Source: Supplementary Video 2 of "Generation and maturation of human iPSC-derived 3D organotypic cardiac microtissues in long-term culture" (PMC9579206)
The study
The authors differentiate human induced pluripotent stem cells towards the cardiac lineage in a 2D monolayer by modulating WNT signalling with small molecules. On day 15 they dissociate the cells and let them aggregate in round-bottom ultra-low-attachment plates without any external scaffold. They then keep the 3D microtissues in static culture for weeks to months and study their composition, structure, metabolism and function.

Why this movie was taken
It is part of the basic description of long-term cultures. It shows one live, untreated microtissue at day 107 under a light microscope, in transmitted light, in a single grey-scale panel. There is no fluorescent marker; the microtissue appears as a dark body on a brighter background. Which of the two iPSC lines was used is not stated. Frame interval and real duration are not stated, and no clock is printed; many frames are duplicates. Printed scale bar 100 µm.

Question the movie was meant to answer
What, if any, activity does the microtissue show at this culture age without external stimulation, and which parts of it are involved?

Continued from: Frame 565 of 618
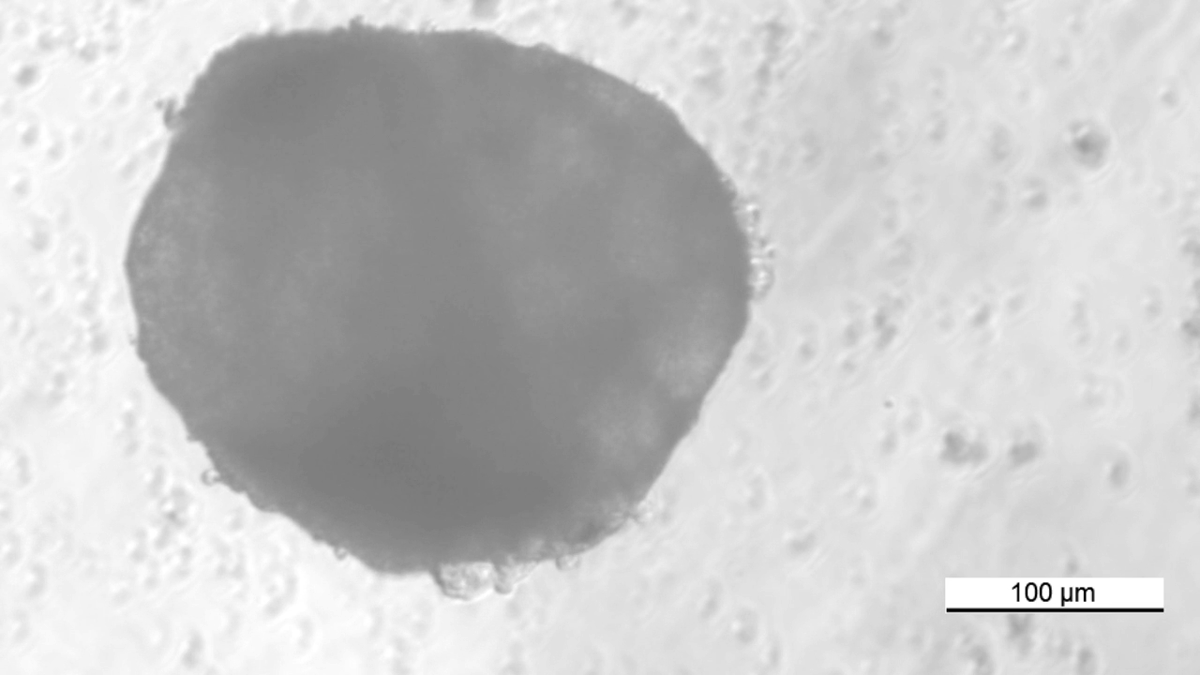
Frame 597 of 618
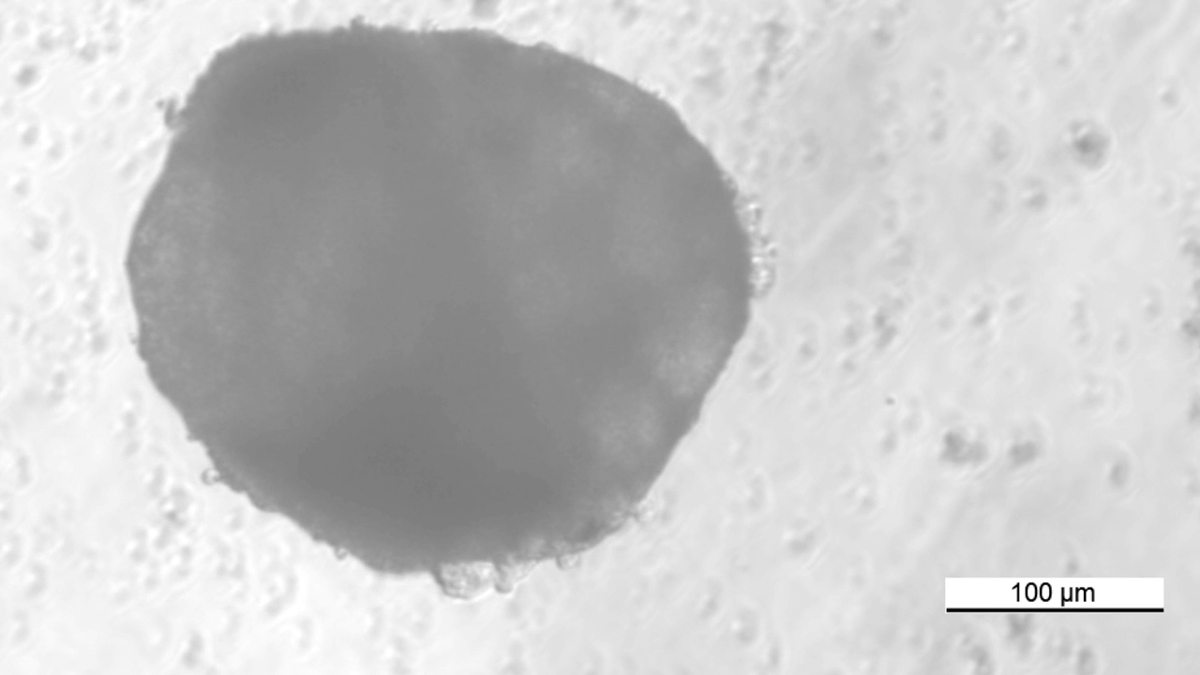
The microtissue finishes the small remainder of its eleventh relaxation and then stays in diastole-like rest, with no twelfth beat. The flank carrying the loose cells moves outward by about 0.5 µm, those cells ride up by about 0.6 µm, and the opposite margin, upper margin and lower blebs shift back by about 0.3-0.4 µm. The changes shrink from step to step, and the outline then holds.

This is the same decaying tail that followed earlier beats, only entered at a later stage because the last note ended with the tissue nearly at rest. Elastic recoil of cells and matrix, with the last cross-bridges detaching, would probably produce it.

The quiet outline shows no after-twitch or retained shortening. Pacemaking myocytes are presumably drifting toward threshold again, which transmitted light cannot show.

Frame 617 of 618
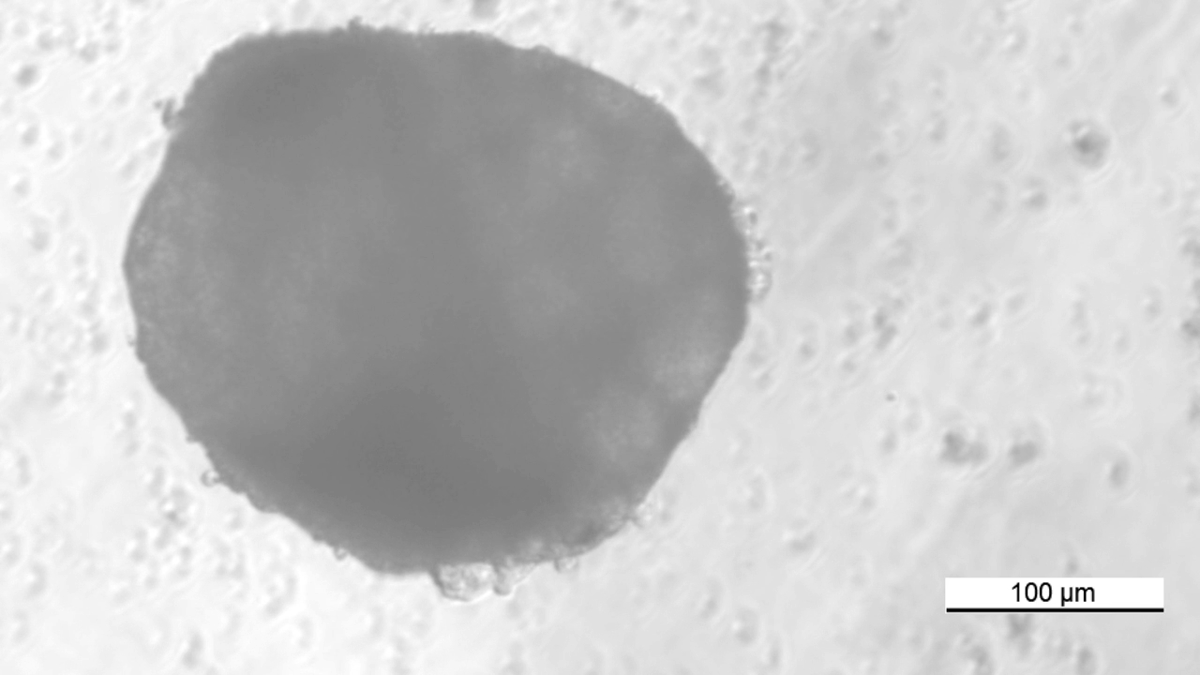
The microtissue contracts a twelfth time without stimulation, and the recording ends before it has fully returned to rest. The first image of this beat already shows a late stage: the flank carrying the loose cells is in by nearly 4 µm at its upper part, the opposite margin bulges by about 2 µm and the loose cells sit about 2.5 µm low, while the upper margin is slightly below its resting level. By the end the flank has recovered about half of this.

The same posture followed the lift in earlier beats, for example the first and seventh, so the lift of the upper margin probably happened between images: the drifting particle jumps forward here as well. Calcium is probably already falling and cross-bridges detaching, while the body has not yet rolled back. Slower-relaxing myocytes remain possible.

At day 107, then, automaticity and contractility persist, and every margin of the body moves in each well-sampled beat. Transmitted light cannot establish which regions generate the force, or the true beating rate.

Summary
Human iPSC-derived cardiac cells, held together without a scaffold, behave here as a self-paced contractile tissue. In comparable cultures, automaticity comes from coupled membrane and calcium clocks [PMC13466060] and depolarisation spreads through gap junctions; calcium release drives sarcomere shortening, and calcium reuptake with elastic recoil restores shape. Only the mechanics are visible here.

Frame 1 caught a late relaxation, since its posture matches the late stage of later beats. Twelve contractions followed without stimulation, the last unfinished at frame 617. All follow one sequence, caught at different stages. Both lower sides first draw in slightly (frames 81, 283, 483). The upper margin then lifts by about 4-4.5 µm, with the lower rim rising and its blebs sliding sideways (29, 297, 337). As it sinks, the flank with loose cells reaches about 4 µm inward (35, 103, 499). The upper margin then dips just below rest while the flank trails (351, 459, 557), and everything settles back. Beats caught at the same stage look nearly identical, with no contracture or weakening.

The playback holds some images and skips others, so frame counts are not time. A particle drifting in the medium is a better relative clock: judged by it, the twelve onsets fit even spacing within the sampling limit. No rate can be given.

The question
The microtissue beats spontaneously and repeatedly at day 107. The movie answers that part clearly: frame 159 shows the contracted shape, frames 325 and 475 the resting shape, and the intervals ending at 59, 123, 209, 267, 303, 365, 417 and 565 show the repeats.

Which parts are involved is answered only partly. Every margin and the lower blebs move while the background stays still, so the whole body takes part in the motion. About half of the displacement is a shared shift and turn of about half a degree; the rest is real deformation, with the body about 2 µm narrower and 2 µm taller at full lift. Passive tissue may be carried along. Myocyte location, beat origin, conduction, force and true rate are not shown.

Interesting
1. Margins move in a fixed order: upper margin first, flank later, flank last to recover. Conduction would cross this body in a few milliseconds at speeds measured in iPSC-cardiomyocyte monolayers [PMC7844414], so I favour the body rolling as it shortens, with moderate confidence; regional differences in relaxation could look similar. Calcium imaging with motion tracking, in free and gently embedded microtissues, would separate these.

2. The rhythm is probably steadier than it looks. Gaps of 38-68 frames suggest irregular beating, but the drifting particle advances much more evenly from beat to beat. Confidence is moderate, because the particle is itself nudged by each contraction and variations of about a tenth would be missed. That would fit one dominant pacemaking site driving a coupled network. Long timestamped voltage or motion recordings would test it.

3. Deformation is consistently lopsided, with the upper margin and lower blebs sliding in opposite sideways directions. Asymmetric myocyte or matrix distribution might produce a turning force, but dish contact could too. I am confident of the asymmetry, not its cause. Reorienting the same microtissue, then staining whole-mount for troponin, collagen and connexin 43, would help.

